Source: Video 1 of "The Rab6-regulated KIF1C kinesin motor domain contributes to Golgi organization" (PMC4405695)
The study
The authors ask how Rab6A, a small GTPase of Golgi membranes and transport vesicles, interacts with KIF1C, a microtubule motor of the kinesin-3 family, using binding assays, single-molecule imaging and cell experiments.

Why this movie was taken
It is a cell-free assay with purified proteins, imaged by TIRF microscopy. Rhodamine-labelled, Paclitaxel-stabilised microtubules (shown in blue) are attached to a coverslip by anti-tubulin antibody. Full-length His-KIF1C (about 10 nM) is detected with anti-KIF1C antibody and a Dylight 649 Fab fragment (green); green over blue can look cyan. Two fields are side by side: left, labelled Control (exchange buffer, no Rab6A); right, labelled +Rab6 (15 µM GTPγS-loaded Rab6A). The published caption gives the opposite sides; the labels in the frames are followed here. 300 frames cover 12.3 s, about 41 ms per frame. Scale bar 5 µm.

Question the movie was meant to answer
How do the number and the movement of KIF1C spots on microtubules compare with and without Rab6A?

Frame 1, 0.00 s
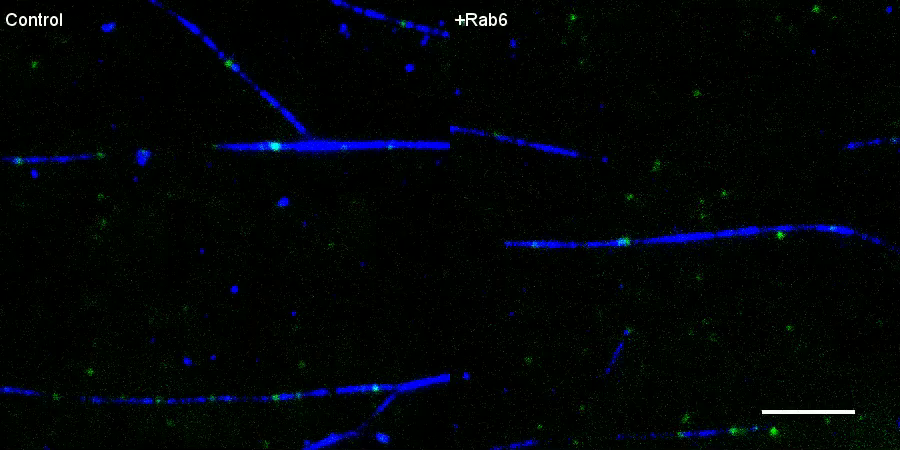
This is a motility system rebuilt from purified parts: microtubules held on glass as tracks, and full-length KIF1C, a kinesin-3 motor that uses ATP to step toward microtubule plus ends. In cells, such motors haul vesicles, and Rab6A marks Golgi membranes and Golgi-derived carriers. GTPγS holds Rab6A in its active, partner-binding state, so with no membrane present the assay asks whether Rab6A itself changes how often KIF1C engages the track or how it moves once there. It could in principle release an inhibited motor, leave it unaffected, or interfere with its grip.

At this instant KIF1C is already bound in both fields. In the control, spots dot several microtubules, with a series along the long lower one and an especially bright spot on the thick upper filament, probably a bundle. That spot may be several motors, perhaps cross-linked by the bivalent antibody. With Rab6A, fewer spots sit on the filaments, though some remain, and many lie off them, probably motor or antibody stuck to the glass. The control also offers more microtubule length, so raw counts are not yet a fair comparison. Nor can one frame separate walking motors from diffusing or stuck ones, and the microtubules carry no polarity mark.

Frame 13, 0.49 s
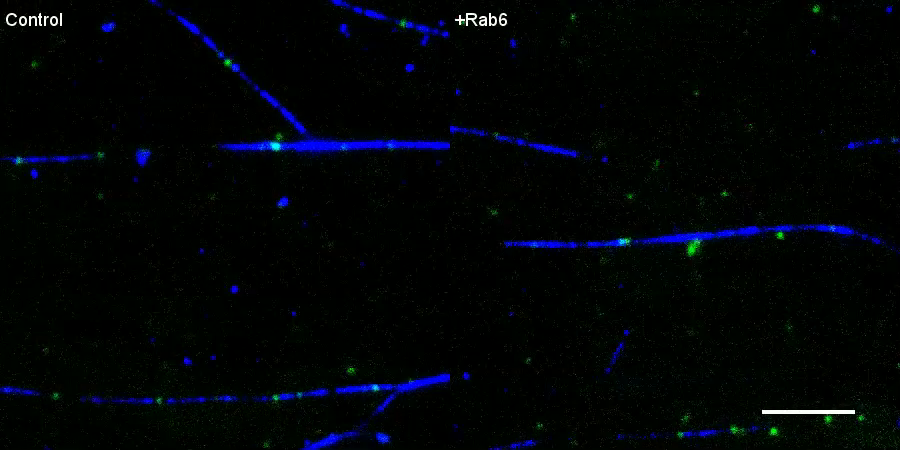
Most bound KIF1C keeps its place for this half second, including the bright signal on the control bundle and the main signals on the long Rab6A-field microtubule. The exception is a faint motor on the control's long lower microtubule, which advances roughly 0.15 to 0.2 µm toward the branch while its neighbours hold still. That suits a motor whose average speed in other work is 0.45 µm/s (PMC6584639), so it is probably stepping. The same speed means that a short hold elsewhere doesn't show a motor is stuck.

Some signals turn over. One faint spot on that microtubule is lost within 0.2 s, through detachment or bleaching, and the advancing motor dims. Several faint off-track spots with Rab6A also dim, as expected of bleaching or loose sticking to the glass.

Late in the interval a large, bright KIF1C cluster appears on the Rab6A-field microtubule at 0.45 s, with nothing there one frame earlier, and by 0.49 s it has shifted off to the filament's side. It must have come from solution, and is probably an aggregate or antibody-linked group. Its sideways departure argues against productive binding, and it is no evidence of a Rab6A effect.

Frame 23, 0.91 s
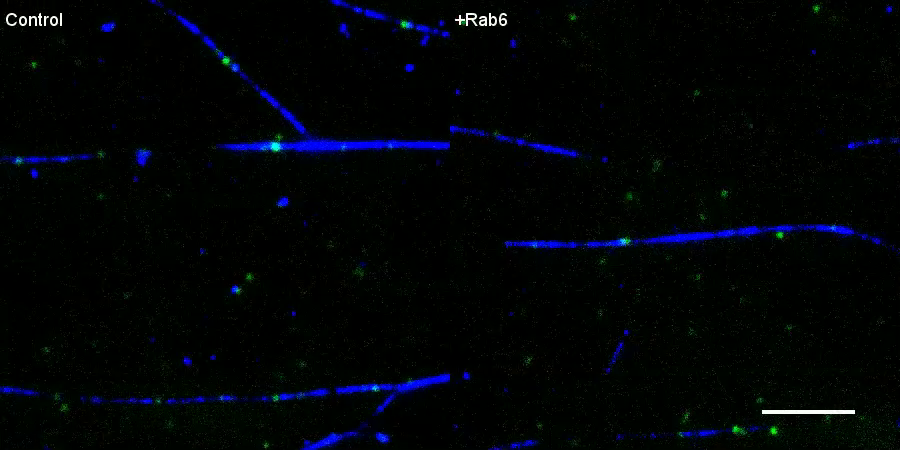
KIF1C is now stepping on two control microtubules, while brief encounters from solution dominate elsewhere. On the long lower microtubule, the faint motor seen moving earlier gains about another 0.3 µm toward the branch. Since the start it has averaged about 0.5 µm/s, close to the speed reported for KIF1C in other work. On the oblique microtubule, a faint new motor appears just beyond the brightest one and moves away from the bundle at a similar rate. The brightest motor itself shifts about 0.1 µm the same way, while its inner neighbour holds still, so this is not drift.

The large cluster beside the Rab6A-field microtubule is gone by 0.58 s, so it never docked. A smaller KIF1C signal touches the same filament at 0.62 s, lies beside it a frame later and is lost by 0.70 s. That is a failed capture, or a particle drifting through the thin TIRF layer, rather than a processive run. Faint off-track spots also come and go in the control, so this traffic is not specific to Rab6A.

The main signals on the long Rab6A-field filament do not advance, and one on the lower filament shifts only about 0.1 µm. Longer tracking is needed before assigning a Rab6A effect.

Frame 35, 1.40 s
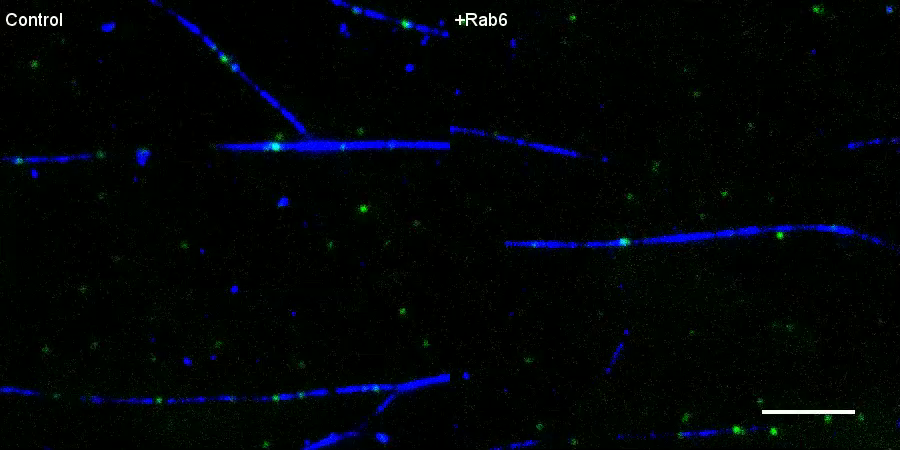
Control KIF1C is walking on several tracks at different speeds. On the long lower microtubule, the fast motor closes on a slower one ahead and by about 1.3 s the two can no longer be told apart. The slower signal brightens as this happens, so the fast motor probably caught up with it, although loss of one and a chance brightening of the other could look the same.

On the oblique microtubule, the faint motor farthest from the bundle moves about 0.25 µm farther out, and the brightest one about 0.1 µm the same way. Successive shifts in one direction, at up to 0.5 µm/s, favour ATP-driven stepping over diffusion. If so, that microtubule's plus end lies away from the bundle. KIF1C on the uppermost microtubule creeps about 0.1 µm, and a faint signal beside the bright bundle signal moves up and merges with it. Fresh off-track spots show that motor or antibody still reaches bare glass too.

With Rab6A, the main bound signals move little and only a faint signal joins the long filament, at about 1.15 s. This fits weaker engagement, but the shorter track length and brief observation leave chance as an explanation.

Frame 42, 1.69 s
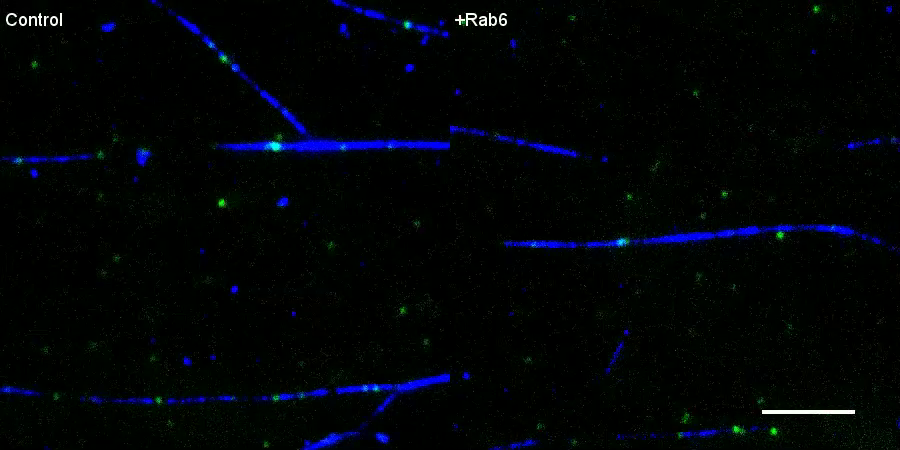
KIF1C keeps engaging the control tracks. A faint signal lands at the far end of the long lower microtubule at about 1.45 s and is still bound at 1.69 s. Near the branch, a faint KIF1C roughly half a micrometre from a brighter one gains intensity, but it was there from the start, so this is brightening and not clearly a new capture. A faint visitor on the uppermost microtubule is already gone; it stayed only about two frames, too briefly for a run.

The brightest KIF1C on the oblique microtubule slows, moving only about 0.05 µm, while its faint neighbour farther from the bundle gains another 0.15 µm outward. That keeps up its 0.5 µm/s, so the faint motor is the clearer walker of the two.

The most conspicuous change is on bare glass, where one control particle vanishes within a frame and another settles about 3 µm from the bundle. Both reflect delivery and sticking, not motility.

With Rab6A, the main signal on the long filament is really two, about 0.3 µm apart, and the outer one shifts about 0.1 µm outward. It had earlier drifted inward by a similar amount, so this looks more like wandering than a run.

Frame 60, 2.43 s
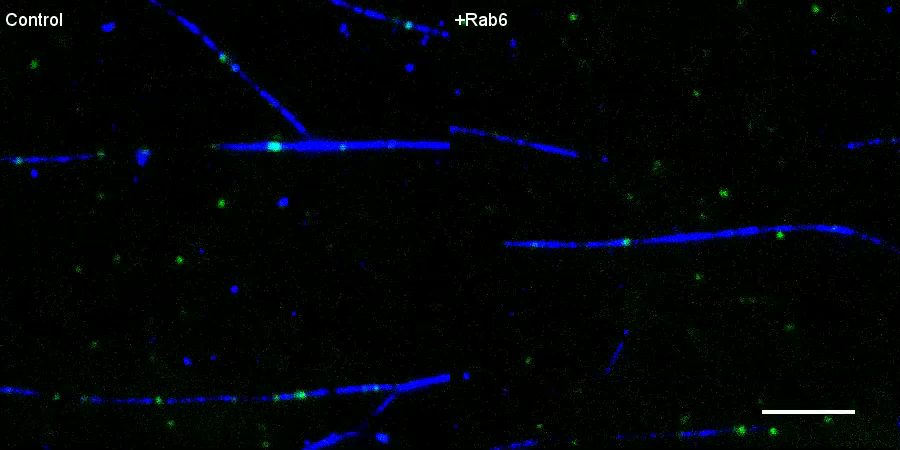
The clearest walk now comes from the Rab6A field, while the control track recruits more KIF1C. With Rab6A, a motor on the lower filament advances about 0.3 µm, mostly after 2.06 s, while the stuck particle near the filament's end holds still, so this isn't stage drift. The speed suits KIF1C and suggests that Rab6A does not abolish stepping. On the long Rab6A-field microtubule, the main signal also appears to shift, but the cause is different. The outer member of its close pair wanders a little farther out and is then lost at about 2.27 s, by detachment or bleaching, while the inner one stays where it was.

On the control's long lower microtubule, a faint KIF1C that had crept about 0.15 µm toward the branch since the start brightens sharply at about 2.3 s. A second signal appears at the same moment about 0.3 µm behind it with no motor seen travelling in, so more KIF1C probably landed from solution. Another faint signal lands nearer that microtubule's far end at 1.85 s.

On the control's oblique microtubule, the fast outer motor is lost at about 2.0 s after roughly 0.65 µm, and the brightest one has paused.

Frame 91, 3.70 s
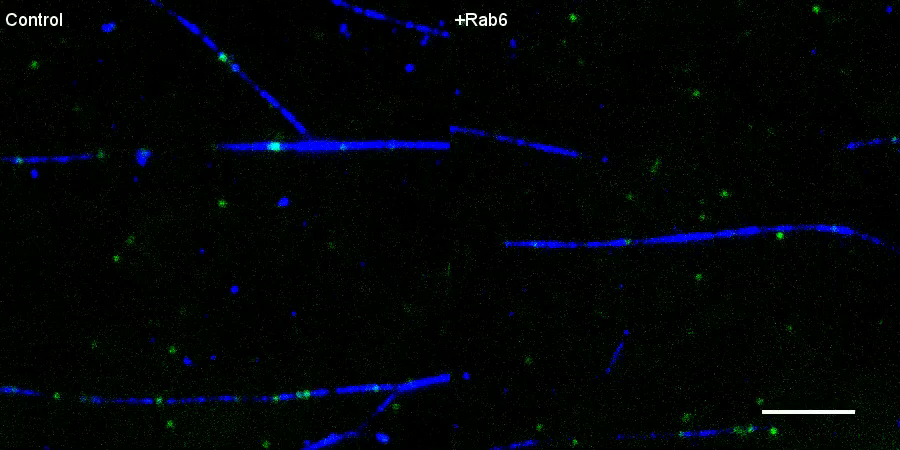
KIF1C lands durably on a Rab6A-field track, and the best walk in the movie so far is on the same filament. The motor on the lower filament moves a further 0.4 µm or so toward the stuck particle at about 0.35 µm/s, while that particle holds still. Its steady progress through successive frames favours ATP-driven stepping. From about 3.0 s another KIF1C stays bound at the place the walker has left. This weakens my earlier impression that lasting captures occur mainly in the control. The remaining main signal on the long Rab6A-field microtubule dims abruptly by 3.04 s without advancing, probably through bleaching or loss of one of several molecules.

In the control, the signal that landed behind the brightened one on the long lower microtubule is lost at about 3.0 s. A replacement lands roughly half a micrometre behind at 3.3 s, so two are again resolved. The leading one has moved about 0.2 µm toward the branch, much of it around 3.0 s. KIF1C on the uppermost microtubule walks slowly, nearly 0.5 µm since the start, before it is lost at about 3.15 s by detachment or bleaching. The oblique-track motor remains paused.

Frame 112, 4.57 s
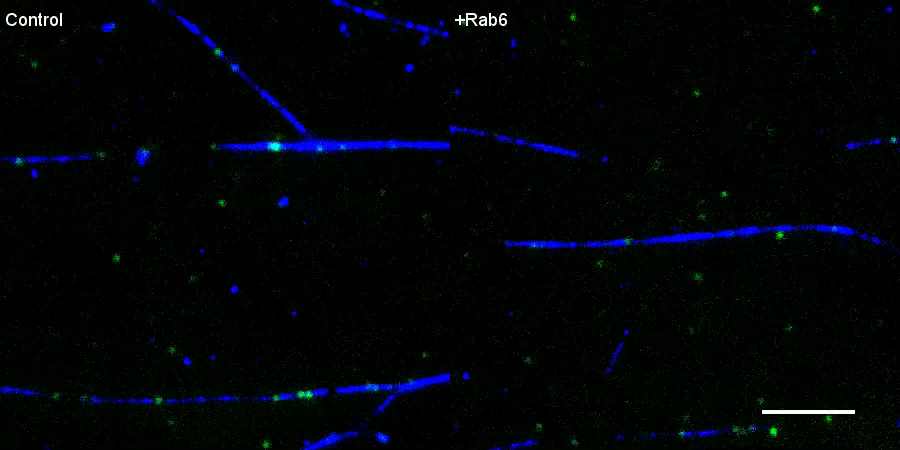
KIF1C on the control's oblique microtubule ends a pause of about two seconds with a clear directed run. Its outer motor advances nearly 0.4 µm away from the bundle, with most of the movement late in the interval, while its neighbour on the same filament stays put, so drift cannot explain it. The speed during the run, 0.4 to 0.5 µm/s, suits ATP-driven walking, so this motor probably pauses between runs, and the plus end probably lies away from the bundle. On the long lower microtubule, both members of the close pair also creep about 0.1 µm toward the branch.

Control tracks keep exchanging motors too. A KIF1C signal appears on the bundle near the junction at 4.44 s and is still bound at 4.57 s without approaching along the filament, so it probably landed from solution. At the far end of the long lower microtubule, the motor that landed at about 1.45 s is lost at 3.8 s after walking roughly 0.4 µm toward the branch.

With Rab6A, the main motors on the long filament hold position, and the walker on the lower filament slows to about 0.1 µm and dims. Reduced engagement remains possible, but the shorter tracks still prevent a fair comparison.

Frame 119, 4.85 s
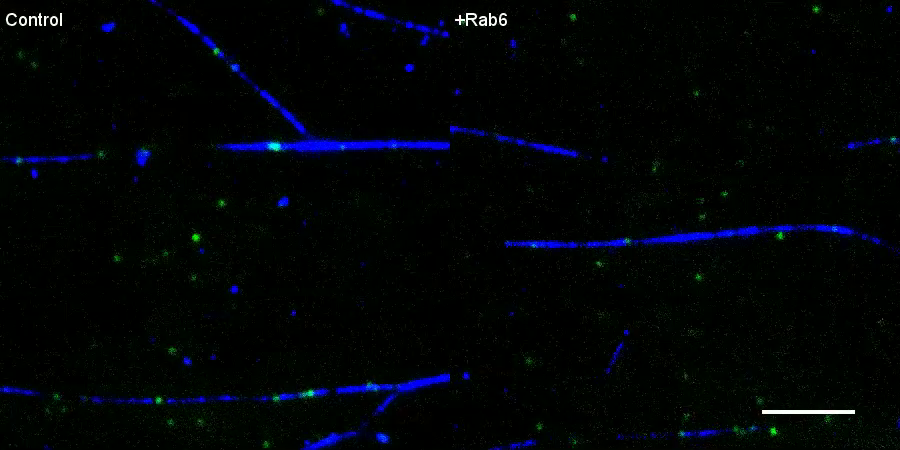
Control KIF1C is now letting go of its tracks about as readily as it binds them. The signal that landed on the bundle near the junction is gone by 4.77 s, so it stayed only about 0.3 s, a weak or failed engagement rather than a run. On the long lower microtubule, the trailing member of the close pair dims from about 4.77 s but remains bound, roughly 0.4 µm behind the leading one. Both shift slightly toward the branch, so this is probably loss of one of several labels or motors and not detachment of the whole signal.

The oblique-track motor edges about 0.1 µm farther from the bundle, the tail of its recent run.

A bright control particle appears on bare glass at 4.61 s and vanishes by 4.77 s, as one of similar brightness settles nearly 3 µm away. If they are the same particle, it hopped by diffusion, far too fast for a kinesin.

With Rab6A, the main bound motors hold position, with no clear new capture or run.

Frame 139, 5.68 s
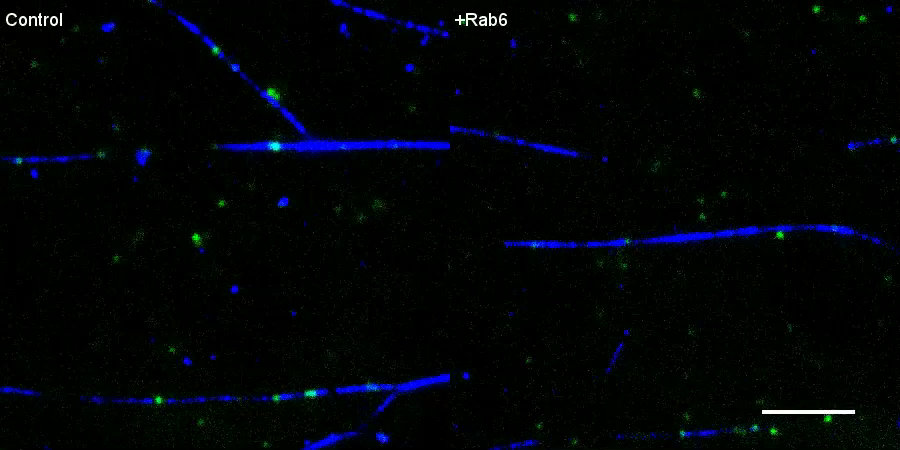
Slow advances continue on both lower filaments, while most other track-bound KIF1C holds its place. On the control's long lower microtubule, the dimmer trailing signal gains about 0.3 µm toward the branch and the leading one about 0.2 µm, so the gap between them narrows to less than 0.3 µm. Fixed signals on the same filament make drift unlikely, and the shared direction favours stepping. Nearer that filament's far end, a signal that had been fixed since the start largely disappears at about 5.5 s, by bleaching or detachment. On the oblique microtubule, the outer motor gains only about 0.05 µm in 0.8 s, when 0.5 µm/s would carry it about 0.4 µm, so it is pausing again after its run.

A large KIF1C signal appears beside that microtubule, between this motor and the bundle, only at 5.68 s. It must have come from solution. Its size and partial offset suggest an aggregate or antibody-linked group, and whether it docks is unknown.

With Rab6A, the main motors on the long filament stay in place, but the walker on the lower filament gains another 0.15 µm or so toward the stuck particle. Off-track spots come and go here too, so motor or antibody still reaches the glass.

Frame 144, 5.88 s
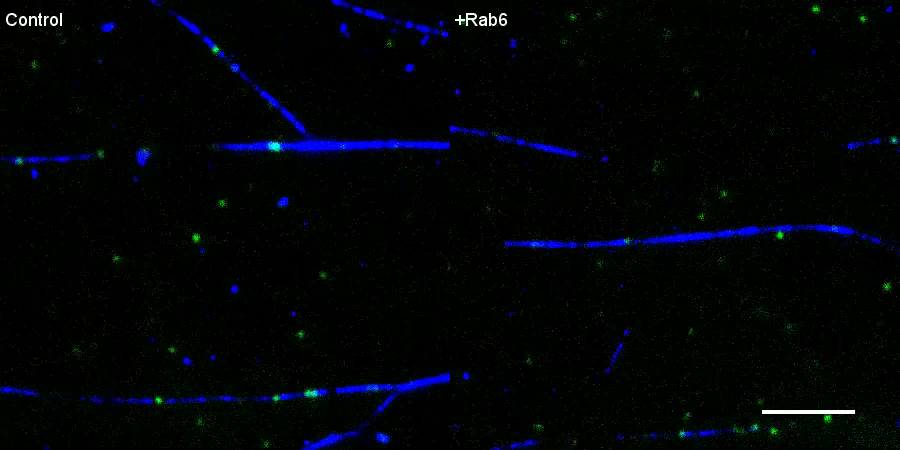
Delivery from solution, not stepping, accounts for most of this interval. The large KIF1C cluster beside the control's oblique microtubule is gone one frame (about 40 ms) later, so it never docked. A fainter particle appears off that filament at 5.76 s, nearly 2 µm away, and fades by 5.84 s. If it is the same cluster, it moved at over 20 µm/s, which means diffusion rather than motor-driven travel.

The outer motor on the oblique microtubule and the bright bundle signal stay put, as expected over 0.2 s, when a walker would cover only about 0.1 µm. On the control's long lower microtubule, the close pair keeps its brightness and the leading member edges about 0.05 µm ahead. Nearer the branch, one of two neighbouring KIF1C signals is lost at about 5.84 s while the other stays, probably by detachment or bleaching.

With Rab6A, the main bound motors also hold position. A particle touches bare glass near the long filament's far end, but no clear track capture follows. Particles reach control glass too, so neither field offers new evidence of a Rab6A effect.

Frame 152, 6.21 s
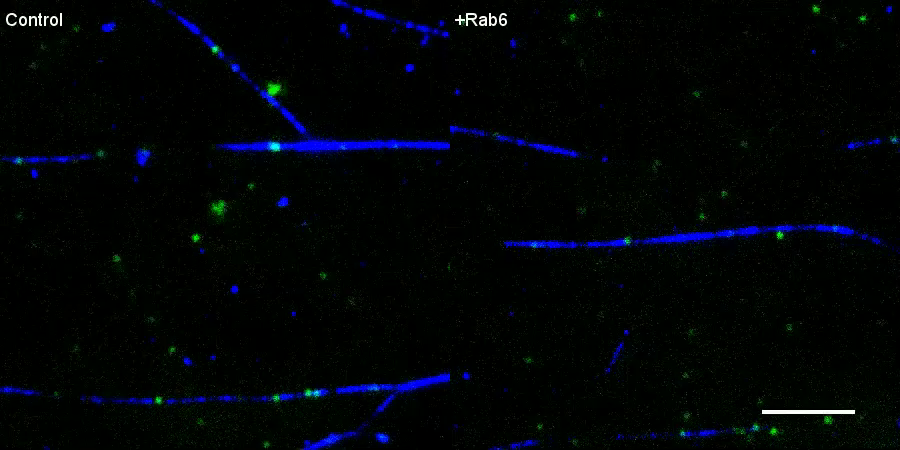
KIF1C is again reaching the control surface in large assemblies, while most motors already on the tracks stay put. A big cluster lights up beside the oblique microtubule at 6.21 s, near where one visited at 5.68 s, and a second appears over bare glass several micrometres away. Only a faint signal precedes the first, at 6.17 s, so it probably dropped into the TIRF layer from solution. Both are probably aggregates or antibody-linked groups, and neither has yet been seen to dock.

The control's oblique-track motor and bundle signal hold position. On the long lower microtubule, the leading member of the close pair pulls about 0.1 µm farther ahead and dims, while the trailing one stays put. They now lie just over 0.4 µm apart. A front motor stepping off from a paused rear one would explain this.

With Rab6A, the main motor on the long filament brightens without advancing, perhaps through a new landing or label fluctuation. A glass-bound particle is lost by 5.92 s, but no clear run occurs. The contrast in large clusters concerns delivery, not Rab6A's effect on stepping.

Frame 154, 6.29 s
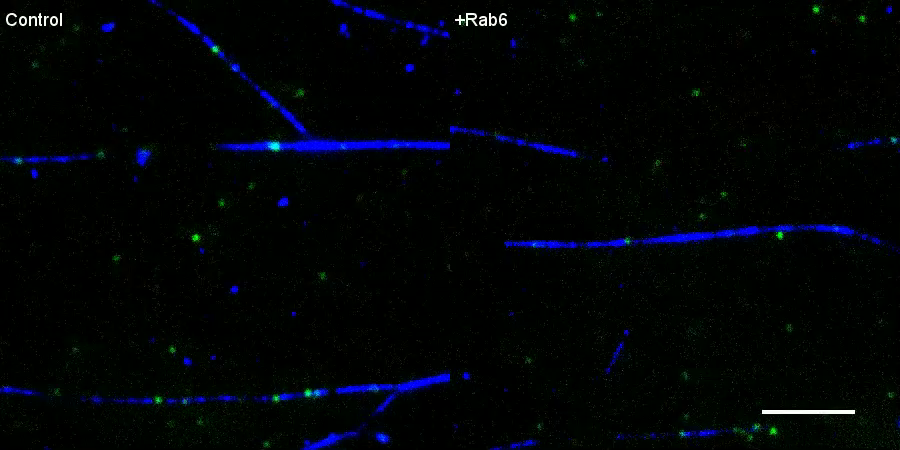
Neither large KIF1C assembly docks. Both are lost from the control surface within one frame (about 40 ms), which marks them as aggregates passing through the TIRF layer. A faint particle lies about 1.4 µm from where the oblique-track cluster was at 6.29 s. If it is a remnant of that cluster, it moved at over 15 µm/s, which means diffusion, not stepping. The small signal left close to where the other cluster had been is the particle that settled on the glass at about 1.6 s, so nothing from that cluster need have stuck.

On the control's long lower microtubule, a faint KIF1C signal appears at 6.29 s, over 1 µm from its nearest bound neighbour. It probably landed from solution, but one frame cannot show lasting capture. The close pair, the oblique-track motor and the bundle signal hold position.

With Rab6A, the main motor on the long filament dims again without moving, so its recent brightening was probably label fluctuation or a brief visitor. A bright off-track particle beyond the end of the lower filament dims sharply. It has flickered in place since the start, so label blinking or small excursions in depth fit better than loss. No clear new capture follows.

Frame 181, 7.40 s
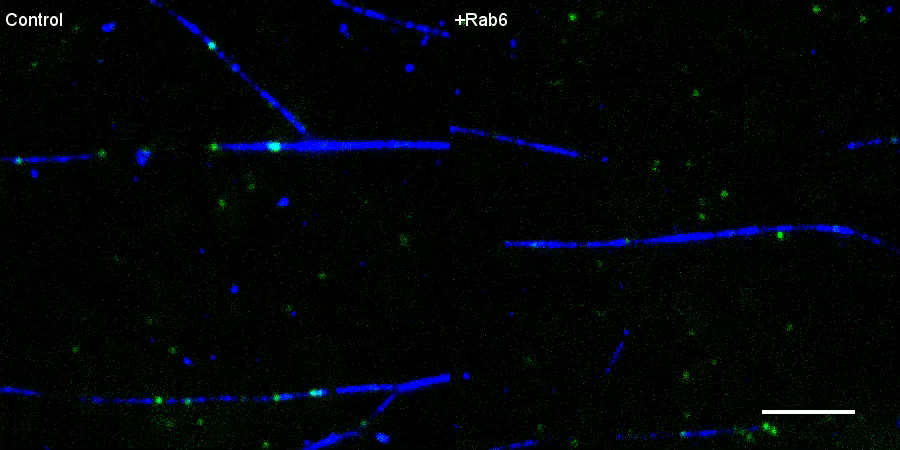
KIF1C is stepping along tracks in both fields. With Rab6A, the walker on the lower filament advances steadily by about 0.5 µm toward the stuck particle near its end, while that particle holds still. Progress through successive frames at roughly 0.45 µm/s strongly favours ATP-driven walking, so Rab6A does not abolish stepping. This is the same signal that has moved along this filament since the start, now about 1.7 µm in all.

The control's oblique-track motor gains another 0.3 µm or so in small increments away from the bundle, which strengthens the run-and-pause reading. On the long lower microtubule, the trailing member of the close pair advances about 0.25 µm and the leading one about half as much, so the gap narrows to roughly 0.35 µm. Both are probably walking.

Control capture also continues. The faint signal that appeared at 6.29 s is still bound and has moved about 0.1 µm toward the branch, so it did dock. KIF1C at the bundle's free tip, faint until now, builds up from about 6.8 s without travelling in from the bright bundle signal, so more probably landed from solution. With Rab6A, the main long-filament motor only flickers brighter near 7.03 s.

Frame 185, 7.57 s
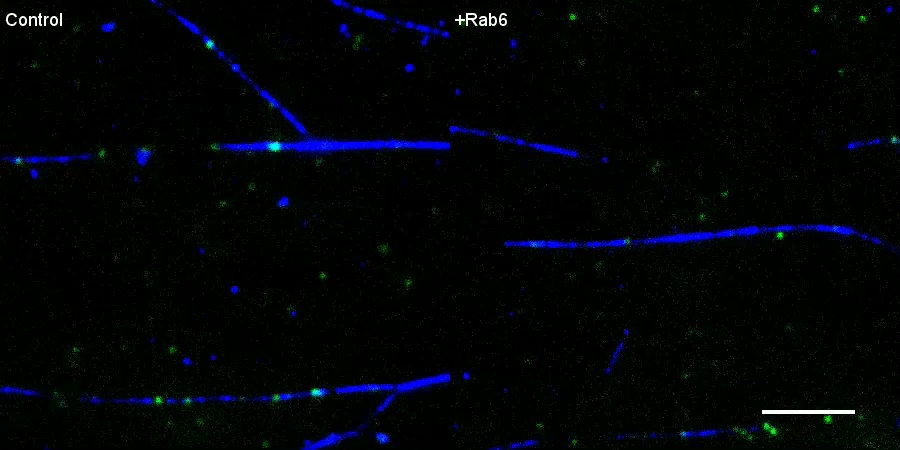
KIF1C mostly holds its place over this 0.17 s, when a walker at 0.5 µm/s would cover less than 0.1 µm. The control's oblique-track motor edges about that far away from the bundle, the same direction as its earlier advances. The close pair on the long lower microtubule now reads as a single signal, because the trailing motor has closed to about 0.25 µm, near the width of one spot.

KIF1C at the bundle's free tip dims sharply without moving inward, so one of several motors or labels was probably lost, or is blinking, while the rest stayed bound.

Delivery continues in the control, where faint particles appear over glass. With Rab6A, the off-track particle about 3 µm beyond the stuck particle brightens by 7.53 s. It has been there, flickering, since the start, so this is not a new arrival. The Rab6A walker on the lower filament is now within about 0.3 µm of the stuck particle and still bright, although the two signals are beginning to overlap.

